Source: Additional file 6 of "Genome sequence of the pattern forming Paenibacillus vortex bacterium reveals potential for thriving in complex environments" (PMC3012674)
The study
The authors sequence the genome of P. vortex, a soil-dwelling, spore-forming bacterium that swarms with flagella and forms patterned colonies, and compare its gene content with 500 other bacterial genomes. Films of living colonies accompany the genome work.

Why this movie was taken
It is part of the description of collective motility. P. vortex (strain V453) on soft Mueller-Hinton agar (0.3% w/v) is filmed by light microscopy, in a single panel, with no fluorescent marker. Extracellular material washed from plates of swarming cells was placed on part of the agar; for the companion movie it was delivered by toothpick and left to soak in. A related figure in the paper shows a colony branch and describes the extracellular material as a dark spot; that the dark spots here are the same is likely but not stated. That figure is at x50; magnification, frame interval and scale are not given for this movie, and no clock or scale bar is visible in the frames supplied.

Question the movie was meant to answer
Does extracellular material from swarming cells affect the swarming of P. vortex nearby, and if so, how?

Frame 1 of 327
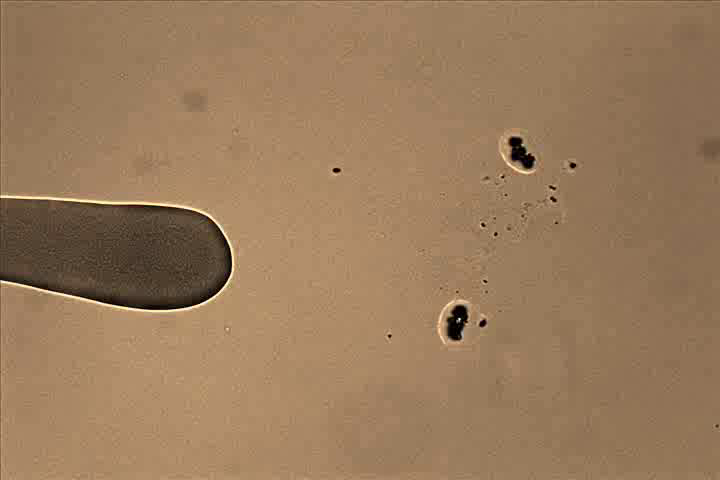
A branch of a *P. vortex* colony is extending across soft agar as a smooth, round-tipped finger of densely packed, swarming cells. In swarms of this kind, rod-shaped cells driven by flagella swim inside a thin fluid film that they draw from the agar and, probably, lubricate with secreted surfactants. The film's edge confines them, so the branch advances when collective pushing and wetting move that boundary outward. Here the fine-grained interior fits a crowd of cells too small to resolve, and the sharp, bright outline marks the boundary, where the film's curved edge refracts light. A single frame cannot show the cells' motion or whether the tip is advancing.

Ahead lies agar with no visible swarm. On it sit two dark clumps in bright-rimmed haloes, with smaller specks scattered around and between them. These mark the treated area, but the clumps need not be the extract itself: in an earlier report of this kind of test the dark marks were agar disturbed by the toothpick, and the extract had soaked in around them (PMC2268691). I call them deposits, whichever they are. The haloes may be small menisci of liquid, and soluble extract could reach invisibly beyond them.

The experiment asks whether this material changes the swarm's course: attraction should bend, broaden or split the tip toward the deposits, repulsion should turn or stall it, and indifference should leave it growing straight. For now the tip is rounded and unbranched, a clear gap short of the deposits, with no obvious response yet.

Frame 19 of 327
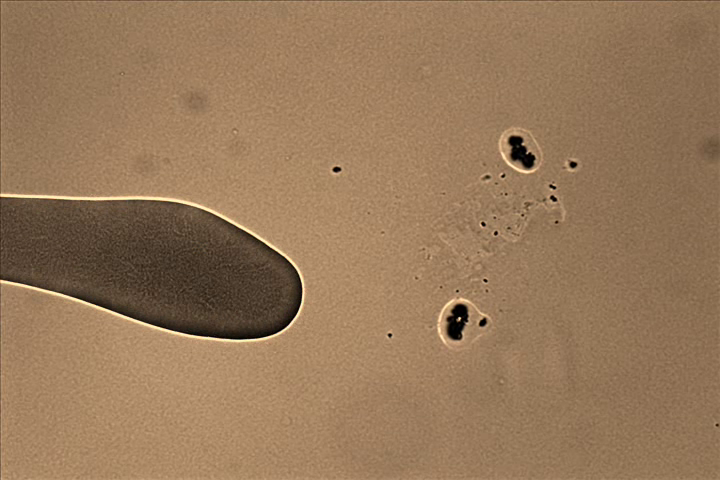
The branch is advancing and turning: its cells are moving the film boundary forward mainly on one side of the tip, so the finger now bends toward the side of the nearer deposit. The tip covers about a third of the original gap to that clump, fastest at the end of the interval. Its leading flank bulges outward while the edges farther back hardly move, as expected if the boundary is pinned there and cells push into the tip. The head also swells somewhat, so more cells and fluid are probably arriving from behind.

This argues against repulsion so far and is compatible with attraction, perhaps through a diffusible cue or easier wetting. However, the tip already leaned slightly this way, and its heading only roughly matches the deposit, so intrinsic curvature remains possible.

The treated area changes a little too. The haloes keep their size on their well-defined sides, although the nearer one's outline becomes visible around a neighbouring speck. A faint textured film between the clumps grows more distinct while bare agar does not, so residue there is probably taking up moisture or relaxing ahead of the swarm, before any contact.

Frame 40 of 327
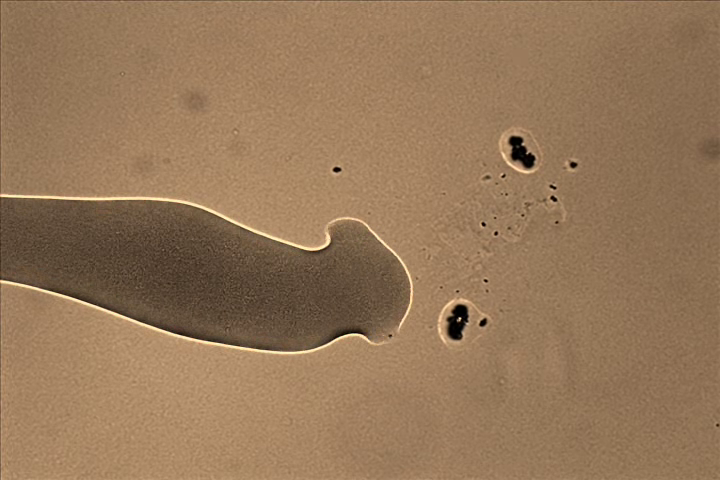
The swarm breaks out of its own boundary. After steady advance of the smooth tip, one point on the front facing the scattered material between the clumps gives way, and a pale, thin lobe spills out. It fans sideways into a mushroom-like cap faster than it moves forward, then slows just short of the nearer clump's halo. The lobe becomes darker and grainier behind its edge, so cells probably follow the fluid in.

The dark, steep margin disappears at the tip while the old flanks barely move, suggesting that the film there flattens and its edge unpins locally. In *Bacillus subtilis*, a stream of swarming cells likewise leaves where the surface-tension barrier is breached (PMC4616241), and *P. vortex* extract has more detergent activity than the growth medium (PMC2268691). Probably the front has met agar already soaked with surfactant or moisture from the extract. Spreading to both sides fits easier wetting better than cells steering up a gradient, though a surface flaw or pressure release could also start a breach.

The breach opens toward the region between the deposits, but the widened cap ends closest to the nearer clump, so its first direction does not show a preferred target. The haloes hardly change, but the lobe's lower edge has just reached a small speck.

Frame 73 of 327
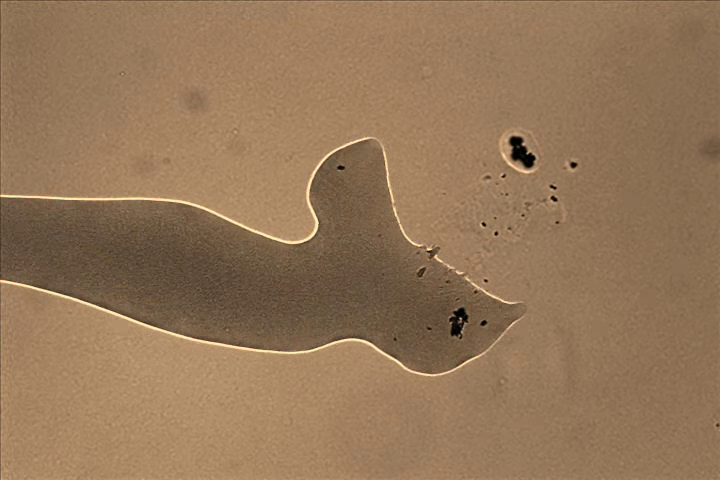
The swarm engulfs the nearer clump and splits its front into two arms. The front creeps forward until it touches the clump's halo, then jumps around the clump and its neighbouring speck, and afterwards slows into a pointed tip. The halo vanishes on contact, so its liquid meniscus has probably fused with the swarm's film, letting capillarity pull fluid and cells across. The dark core stays in place as grainy, cell-bearing film closes around it: the cells cross the material without visible avoidance.

The other arm behaves similarly, advancing fastest as it overruns an isolated speck and then slowing. These bursts argue for local wetting at contact, though the approach beforehand could still involve a diffusible cue.

Between the arms, the front facing the scattered material lags and becomes concave, with ragged fragments along its edge; textured residue there may pin the film. The farther clump's halo remains intact and untouched.

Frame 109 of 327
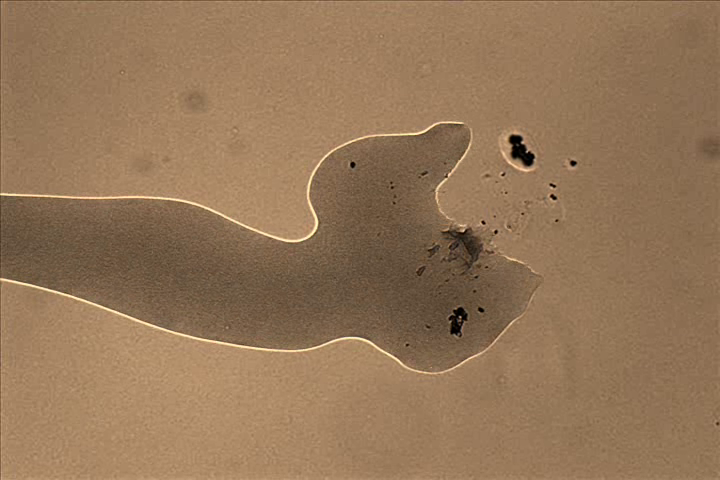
The swarm now turns its growth toward the remaining deposits. The upper arm hooks toward the farther clump, closing roughly three-quarters of the gap, quickly at first and then more slowly. The lower arm gains less, but its tip also turns toward the deposit field. Flanks facing bare agar stay nearly still. Because the farther clump's halo is still intact and separate, contact with that halo cannot explain this turn. The arm may already be crossing agar soaked with extract, which would ease wetting underfoot, or its cells may be biased by a soluble cue; the outline cannot distinguish these. Overall spread is already slowing: the covered area grows only a little over half as fast as in the previous interval.

Between the arms, a faint patch appears just beyond the lagging front, then darkens and gathers into a wrinkled sheet that the swarm gradually surrounds. The advancing film probably wets and buckles deposited residue, although cells entering it could also darken it. The front's bright margin is lost there, so the residue slows the swarm only temporarily. Engulfed specks shift slightly while the large clump stays put, suggesting that fluid flow, perhaps driven by cells, moves only loose material.

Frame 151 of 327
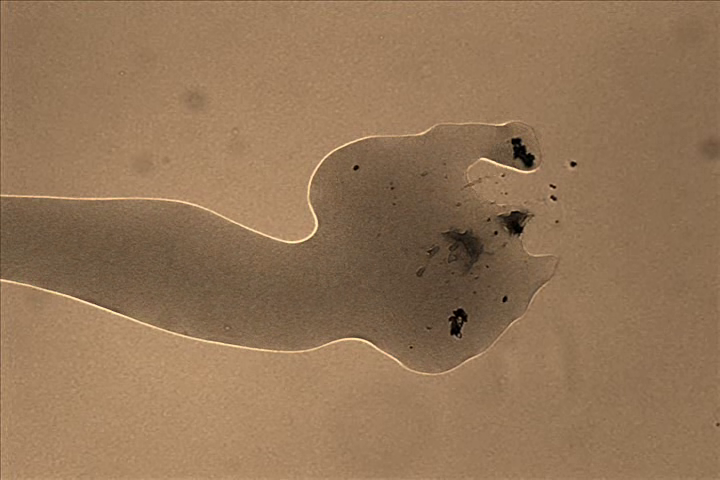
The swarm captures the farther clump and is closing in on the last scattered material. The upper arm creeps steadily until it touches the halo, then changes behaviour: the intact meniscus opens into a narrow, pale bridge, and film quickly wraps the dark core. The bridge then widens and darkens around the clump, so fluid probably connects first and cells stream in behind it. This repeats the first capture, strengthening the case for capillary fusion on contact, while the directed approach beforehand still needs a cue or conditioned agar.

Between the arms, a second faint film of residue shrinks into a compact, dark, wrinkled sheet as the front reaches it. Its contraction favours folding by the wetting front over darkening by cells alone.

The lower arm sharpens into a beak and slows, and the flanks facing bare agar stay pinned. A loose speck near the engulfed nearer clump drifts outward, consistent with flow toward the front.

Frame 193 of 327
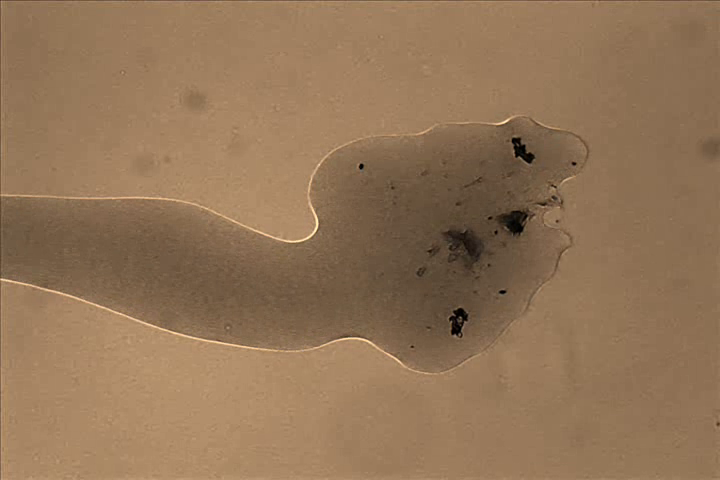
The swarm heals its split front: the arms rejoin as the bay between them closes from its inner end. The upper arm's inner edge first creeps toward the middle front, then the narrow end of the bay fills abruptly and its bright margin disappears. Touching film edges have probably coalesced under surface tension. Grainy film soon matches its surroundings there, so cells evidently follow quickly. Closure then slows around the last specks, where residue wrinkles again and a small clear pocket remains, probably through local pinning.

The upper arm does not stop at the captured clump. It advances past it, engulfs the isolated speck ahead and then slows. The lower arm's beak blunts and gains little, while flanks facing bare agar barely move. Growth therefore still concentrates on the deposit field, though coalescence alone could close the bay without a chemical cue.

The loose speck near the nearer clump now shifts sideways and slightly back, so its earlier outward drift did not establish steady flow toward the front.

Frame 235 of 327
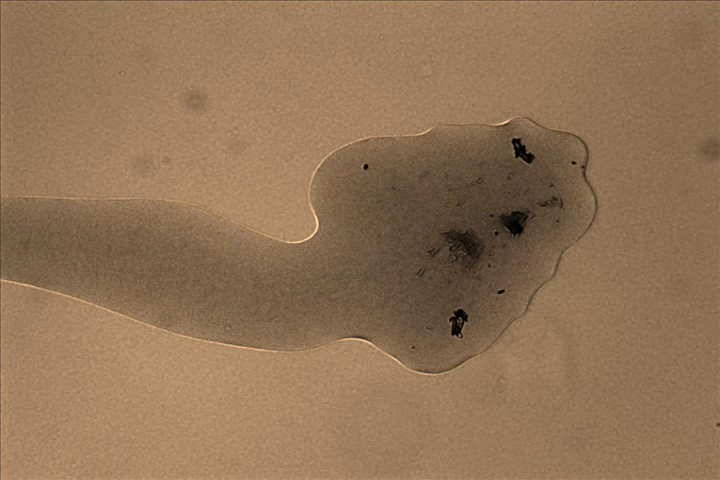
The swarm finishes closing its bay, then nearly stops once the whole deposit field is inside it. Film fills the small clear pocket around the last residue first, the notch flattens, and the same stretch of front quickly bulges outward as a rounded lobe. A concave film edge pulled straight by surface tension would be expected to stop once flat, so this overshoot suggests that fluid and cells from behind, or residue-conditioned agar ahead, push it further. A small speck appears in the growing lobe just ahead of the wrinkled residue, moves out toward the new margin, then travels along it and lodges in the notch beside the upper tip. Fluid therefore probably enters the lobe and turns along its edge. The lobe then hardly advances, while the upper tip, the lower arm and the flanks stay almost still.

The stall fits a local stimulus that ends with the deposits, but it completes a longer decline: the covered area now grows at about a third of its rate in the previous interval and an eighth of its rate before the arms hooked inward. A shortage of fluid or cells at the front is therefore at least as likely. The interior looks darker around the residue, with a paler band behind the new front, perhaps because cells crowd inside a thinner, fluid-rich rim; changed contrast makes this uncertain. A speck near the rear upper flank creeps forward while the clumps stay fixed, so some internal flow probably continues.

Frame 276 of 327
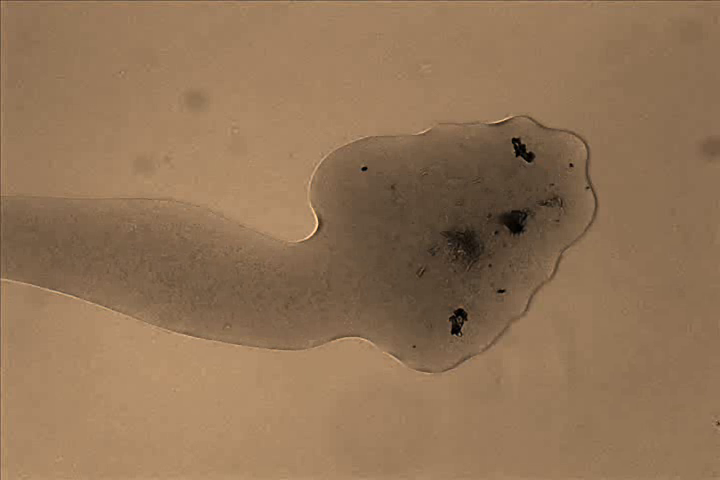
The swarm stays stalled: it holds its lobed outline almost unchanged after taking in the last deposit, while flanks and clumps also stay fixed. The lost stimulus may not be the whole reason, because the branch was already advancing before it touched any material, and its spread had been slowing well before the last deposit was enclosed. Probably the same stalk must now feed cells and fluid to a much wider front, leaving less push at each point to unpin the margin. A local shortage of fluid or nutrients would look similar.

The film inside has not stopped. The small speck lodged in the notch beside the upper tip stays there for the first third of the interval, then slides back along the inner side of the margin into the lobe, and slows again without the boundary moving outward. It thus retraces the way it came, so flow at this rim has no fixed direction. In *Bacillus subtilis* swarms, flow near the edge is faster when the edge spreads slowly (PMC4613199), and similar flow could carry the speck, though one particle cannot establish a stream. The speck near the rear upper flank barely shifts, slightly inward, so its earlier forward creep did not continue. The smoother interior is image compression, so it says nothing about whether cells have slowed.

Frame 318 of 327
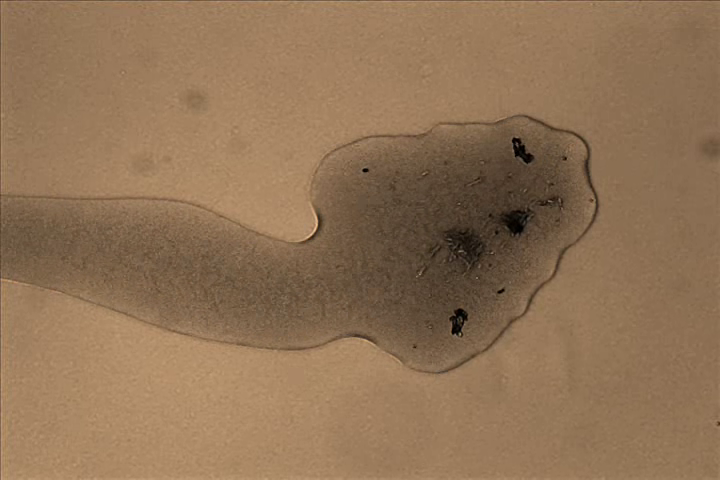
The swarm remains arrested: its wide head keeps the same lobed outline, with every flank and large clump fixed. The front has not restarted after a long pause, so this is a sustained stop rather than a brief lag between bursts. That fits a local stimulus now used up or spread evenly beneath the swarm, but depleted fluid or push would still look the same.

The film inside can still move. The speck at the rim and its neighbour just inside both rest for most of the interval. Then, almost together, the rim speck slides farther along the inner margin while the neighbour moves the opposite way, slightly inward. Opposed, intermittent motions suggest a local eddy rather than one steady rim stream; swimming cells probably drive it, though passive fluid flow could too. Movement inside with no movement of the boundary is compatible with a pinned edge holding back a live swarm, but the cells are not resolved, so it does not show that they are still swimming.

A paler rim now borders the flanks as well as the new front, so it probably reflects the film thinning toward its edge rather than something particular to the front, although a change in focus sharpens it.

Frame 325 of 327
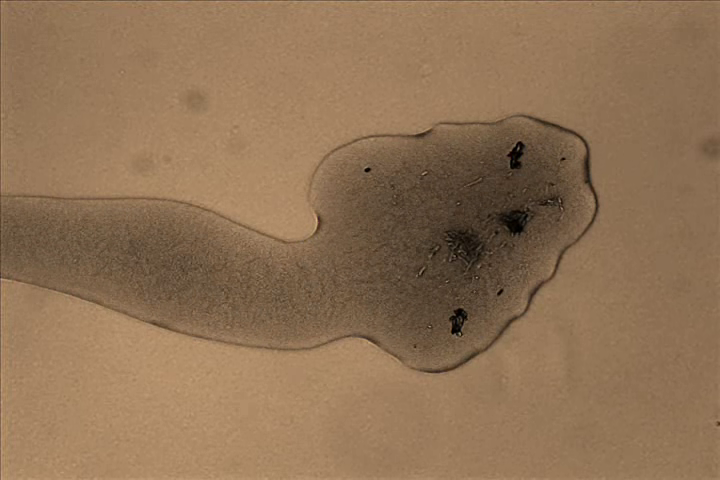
The swarm is still arrested at its edge, yet a large piece of deposit inside it can now turn. Early in the interval, between one image and the next, the dark clump captured by the upper arm swings through more than 50 degrees, from one diagonal lean to just past upright, and shifts backward by about a quarter of its length. It then keeps turning a little in the same direction. The nearer clump and the wrinkled residue stay put. A swing with this much shift fits a clump attached near one end, then partly freed as it softened or as swimming cells pushed on it unevenly. A passive fluid shift or a knock to the plate could do the same, especially as the image sharpens at the same moment, and one turn cannot separate them.

The speck near the rear upper flank shifts slightly forward. The rim speck leaves its place in the lobe in the same step; a dark dot now sits on the margin farther back, near the notch, and may be the same speck carried back again, but its path between is not seen.

Short stretches of margin darken, at the front and along the flanks, without moving outward. Cells may be crowding there or the film edge steepening, although the simultaneous sharpening makes this uncertain. No new push has begun since the deposits were enclosed, so either what drew the swarm forward no longer acts beyond its border, or the front lacks the fluid and cells to respond.

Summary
*P. vortex* advances as a crowd of flagellated cells confined in a thin fluid film, so its front moves only where cell pushing and wetting together unpin the film's edge. Cells are not resolved and no clock is given, so times are frame numbers, with each image held for three frames. A smooth branch (frame 1) lengthens and bends toward the nearer deposit by frame 19, then breaks out as a broad, thin lobe by frame 40. By frame 73 the swarm has engulfed the nearer clump and split into two arms. One arm hooks toward the farther clump by frame 109 and captures it by frame 151. Haloes fuse with the film on contact, and grainy, probably cell-bearing film follows. The arms rejoin by frame 193, and the front takes in the last residue and bulges past it by frame 235. It then stays arrested through frame 325, although specks and one clump still move inside. Spreading slows progressively: area growth falls to a little over half after frame 73, under two-fifths after frame 109 and about an eighth after frame 193. Old flanks stay pinned throughout, so the branch ends as a narrow stalk with a wide head.

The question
The movie answers partly. It supports a local, positive effect: the swarm breaks out near the treated area, spreads among the deposits and crosses the clumps without visible avoidance (frames 73 and 151), so repulsion is unlikely. In the companion movie a branch first curves past its clump, then breaks out sideways through the flank facing the scattered material and engulfs the clump. This repeats the local breakout but not steering from afar. The group's earlier paper reports temporary dispersal of cells into the extract and detergent activity above that of the medium; toothpick marks without extract or medium did not have the same effect, and whether the effect is chemotactic or physical was left open (PMC2268691). Easier wetting by surfactant is therefore the favoured but unproven reading. The hooking of the upper arm while the farther halo is intact (frame 109) could reflect agar already soaked with extract rather than a signal sensed at a distance. The arrest is weak evidence for a spent stimulus, because growth was falling long before the deposits were enclosed. This movie shows one branch, with no blank deposit or branch on bare agar. The dark clumps may be extract or, as in the earlier paper, agar disturbed by the toothpick.

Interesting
1. The swarm captures deposits in two steps: slow approach, then sudden halo fusion (frames 49–55, 130–142). Capillarity probably supplies the jump. Confidence is moderate to high for fusion, low for the approach cue. Test wet inert beads, purified surfactant and washed, surfactant-free material, using wild-type and chemotaxis mutants.

2. Residue gathers into dark, wrinkled sheets as the front reaches it (frames 76–100, 127–142). The material may be a cohesive matrix that the wetting front buckles and cells then occupy. Confidence is moderate for folding, low for composition. Label polysaccharide, protein and DNA, and compare an advancing cell-free fluid front.

3. The edge arrests while the interior stays mobile: one rim speck moves from the new lobe to the notch (frames 211–226), slides back (250–271), then moves on as its neighbour goes the opposite way (307–316). The upper clump swings round in one step (318–319). In *B. subtilis*, flow near the edge is also faster when the edge spreads slowly (PMC4613199), so swimming may continue behind a pinned edge. Confidence is high for the motions, low for their driver. Track beads and labelled cells, block flagella, then add fluid, surfactant or fresh material ahead to see which restarts growth.

